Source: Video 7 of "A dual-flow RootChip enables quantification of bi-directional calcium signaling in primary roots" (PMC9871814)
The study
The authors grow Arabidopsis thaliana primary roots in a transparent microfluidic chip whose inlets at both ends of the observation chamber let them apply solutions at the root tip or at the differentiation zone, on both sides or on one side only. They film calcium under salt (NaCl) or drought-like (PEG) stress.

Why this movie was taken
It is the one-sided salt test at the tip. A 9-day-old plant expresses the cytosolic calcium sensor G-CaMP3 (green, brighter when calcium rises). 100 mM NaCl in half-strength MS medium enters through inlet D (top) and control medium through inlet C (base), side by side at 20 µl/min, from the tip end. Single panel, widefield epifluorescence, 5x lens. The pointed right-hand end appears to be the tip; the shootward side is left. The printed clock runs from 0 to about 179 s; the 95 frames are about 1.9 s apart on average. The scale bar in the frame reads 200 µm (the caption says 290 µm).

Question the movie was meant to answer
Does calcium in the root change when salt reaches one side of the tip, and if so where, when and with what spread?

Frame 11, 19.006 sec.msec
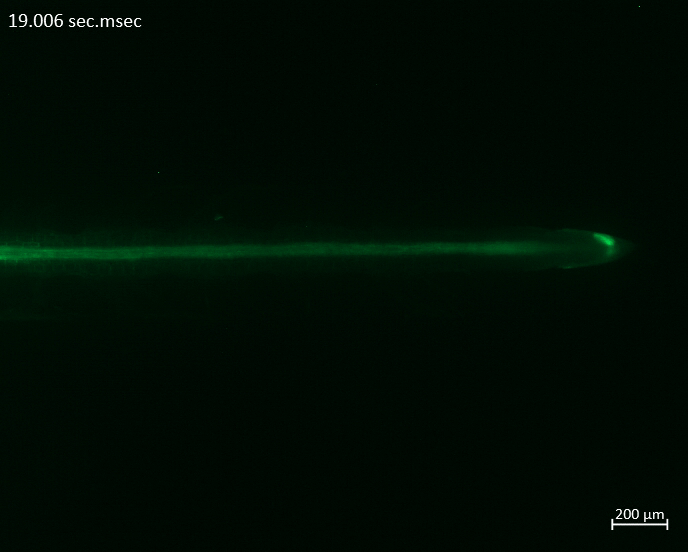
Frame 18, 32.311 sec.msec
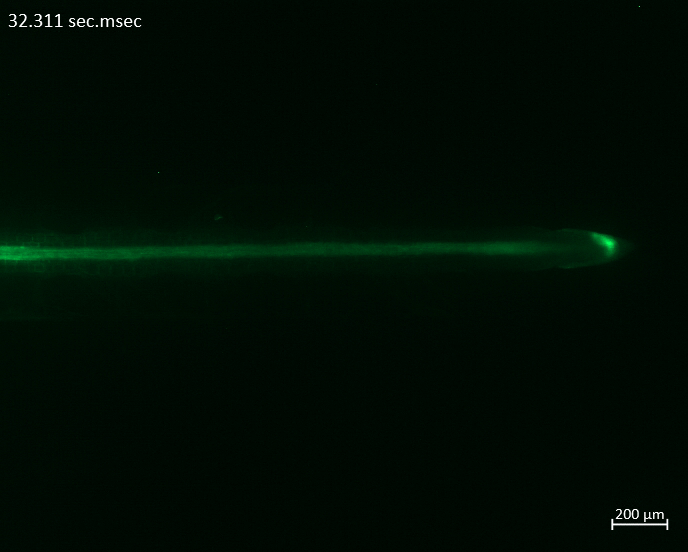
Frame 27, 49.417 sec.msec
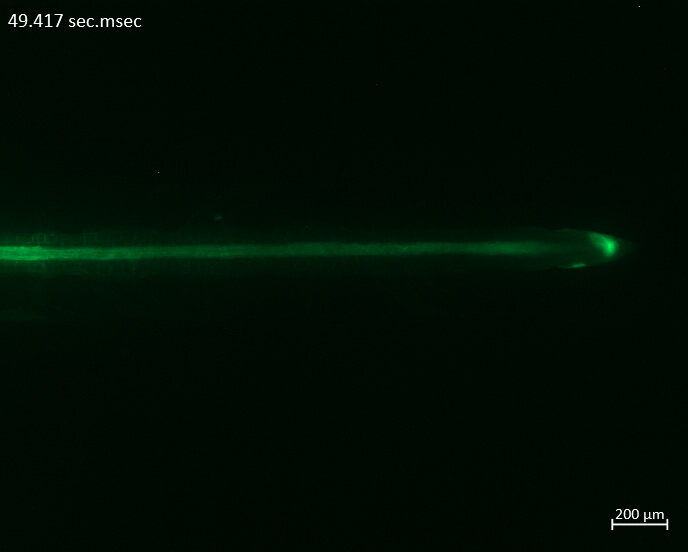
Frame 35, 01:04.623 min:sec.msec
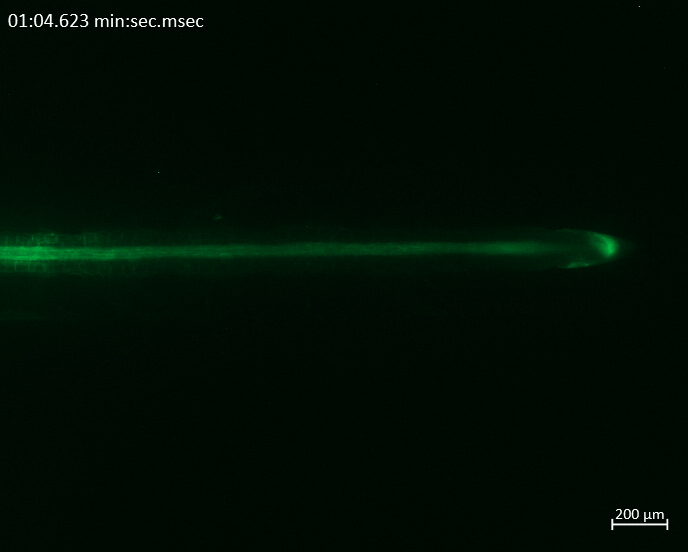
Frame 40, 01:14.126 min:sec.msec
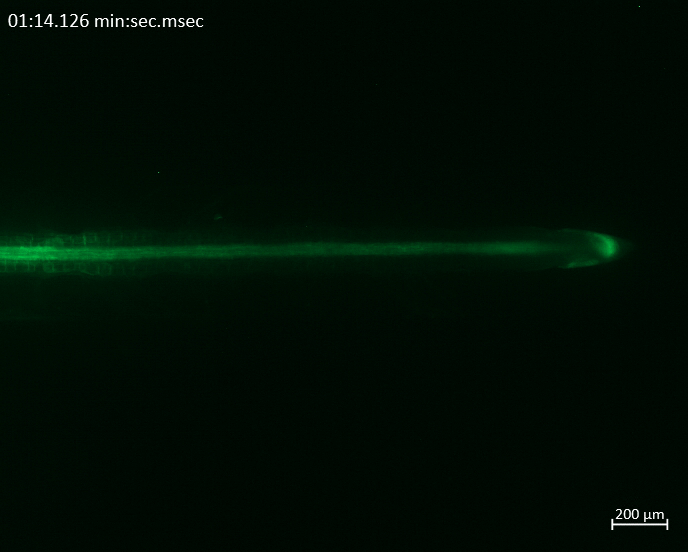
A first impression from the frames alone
The mature stele leads its overlying outer cells, and the rise travels tipward against the inflow. Seen: G-CaMP3 in the mature stele is clearly raised by about 19 s. The raised stretch lengthens tipward at roughly 10 µm/s, by the in-frame scale bar. Most outer cells beside it become strongly outlined only at about 55 to 80 s, also in a tipward order. Known: outer cells meet external salt first, mature endodermis restricts salt entry to the stele, and salt waves are usually described as running shootward in cortex and endodermis. Inference: an inside-first, tipward order is hard to explain by salt sweeping past. It could be a relay along vascular cells from older tissue out of view, a pressure or water-potential change in the xylem, or salt reaching the shoot-side tissue first. Graded sensitivity with age could mimic a wave.

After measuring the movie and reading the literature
Salt calcium rise creeps tipward through root's core
In one root given salt on one side from the tip end, calcium in the central core of the older part rose within about 10 seconds and the bright stretch lengthened about 0.4 mm toward the tip, although the paper's text says the signal moved toward the shoot; the outer cells mostly brightened strongly later, but which layer started first cannot be settled.

What the claim needs and lacks comes first. An inside-first relay needs layer-resolved imaging, a marked salt arrival and a repeat. The first two cannot be run on these files; the repeat came out against it, in 0 of 3 other treated movies. In Video 3, which also has a tipward limb, the stele mostly trails the outer cells.

What is seen, in one root: the core of the mature region brightens at the left edge, and the bright stretch lengthens tipward. Half-rise moves from 20 s to about 50 s over some 110 pixels, about 10-14 µm/s depending on scale and bin. It stalls after about 0.4 mm. The outer strips reach half-rise later than the stele in 21 of 22 bins, by a median of 12-16 s, and glare subtraction does not remove this. But at 10% of the rise the stele leads in only 17 of 22, by 1-4 s, and at 80% in 16 of 22. The honest statement is that the stele makes most of its rise early and the outer cells make theirs in a later burst at 67-82 s. Which layer starts first is unsettled. One outer cell rose before its neighbouring stele, and the outer cells' tipward order is loose.

The direction is the firmer part. Solution crosses the field in well under a second by the paper's calculation, so flow does not draw the front. Tip and left-edge stele start within 2-5 s of each other, 2 mm apart, with only 6-11% rise across much of the gap and a late 12-22% rise nearer the tip. A wave from the tip is therefore unlikely here. A separate start in the differentiation zone fits best. Whether tipward spread is a relay or graded delay with age is untested, as are xylem pressure and sensor pH. Both controls stayed flat.

The paper plots this but words it otherwise. Its kymograph and heat map show the left-edge signal growing tipward, while the text says shootward at 4.2 µm/s. Supplemental Fig 3g,h shows ED2 rising slowly with ED1 nearly flat, and cannot settle direction. This mismatch, for the one root shown, is the useful result; I cannot speak for the other roots in n=5. A bidirectional wave from a salt-sensing site in the early differentiation zone is already described (PMC9960406). What is left as new is the late outer burst in one root.

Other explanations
1. Graded delay or sensitivity with age, no relay (about 0.35). For: amplitude falls tipward and the front stalls. Nothing here excludes it; a dye-timed arrival and a moved inlet are needed and cannot be run.

2. Shootward wave from the tip, as the text says (under 0.05 for this movie). Against: near-simultaneous start and opposite slope.

3. Optical mixing in widefield as the source of the layer order (about 0.3 for the order, not for the tipward stele front). For: onset lag of only 1-4 s at 10%; a stele bump at 68-70 s coincides with the outer peak. Against: half-rise lag survives glare removal.

4. Slow salt entry from a surface layer or the shoot side (about 0.1). The upper (salt) side runs ahead of the lower at x<30. Against: outer cells should then lead clearly.

5. Water-potential or pressure change in xylem: a possible cause, untested. PEG Video 8 shows near-synchronous mature rise and a late stele gain to about 2x.

6. pH: cpGFP brightens with alkalinity (established); 100 mM NaCl alkalinises stele, but over hours (PMC9960406). Unlikely.

7. Drift, lamp change, bleaching: rejected.

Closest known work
Nearest opened: PMC9960406, which summarises a 'sodium-sensing niche' in the early differentiation zone starting a calcium wave that spreads in both directions; I did not reach its primary source. Same: a start away from the tip and a tipward limb. Left as new: only the later main rise of outer cells, in 1 root.

PMC9871814 (source, opened): same event plotted, opposite direction in words; tipward stele movement is reported there for salt at the differentiation zone (5.2-6.8 µm/s).

Choi 2014 (PMC4035928, not available; as described): cortex and endodermis, bidirectional, 400 µm/s.

Stanley 2018 (not opened): transverse, 14.1 µm/s.

PMC10816847 (abstract only): hydraulic and calcium waves, root to shoot, potato.

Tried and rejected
Generality of inside-first: rejected. Half-rise, outer minus stele: Video 3 median -6 s (lower) and -19 s (upper); Video 1 -1.5 and -2.5 s; Video 8 -6 and 0 s. In Video 3's tipward limb (x 330-430) the stele moves at a fitted 7 µm/s but at x 360-400 trails the outer cells by 16-57 s except one upper bin level (51 against 50 s). Video 3's shootward limb (stele 19 µm/s) shows the method detects the opposite direction. In Videos 3 and 8 the signal first dips, so half-rise was taken from the minimum.

Clean inside-first onset: not established (17 of 22 at 10%). Glare as the whole half-rise lag: subtraction lengthens it. Bulk flow, drift, repeated frames, stele saturation: rejected. Searches found no inside-first tipward salt wave.

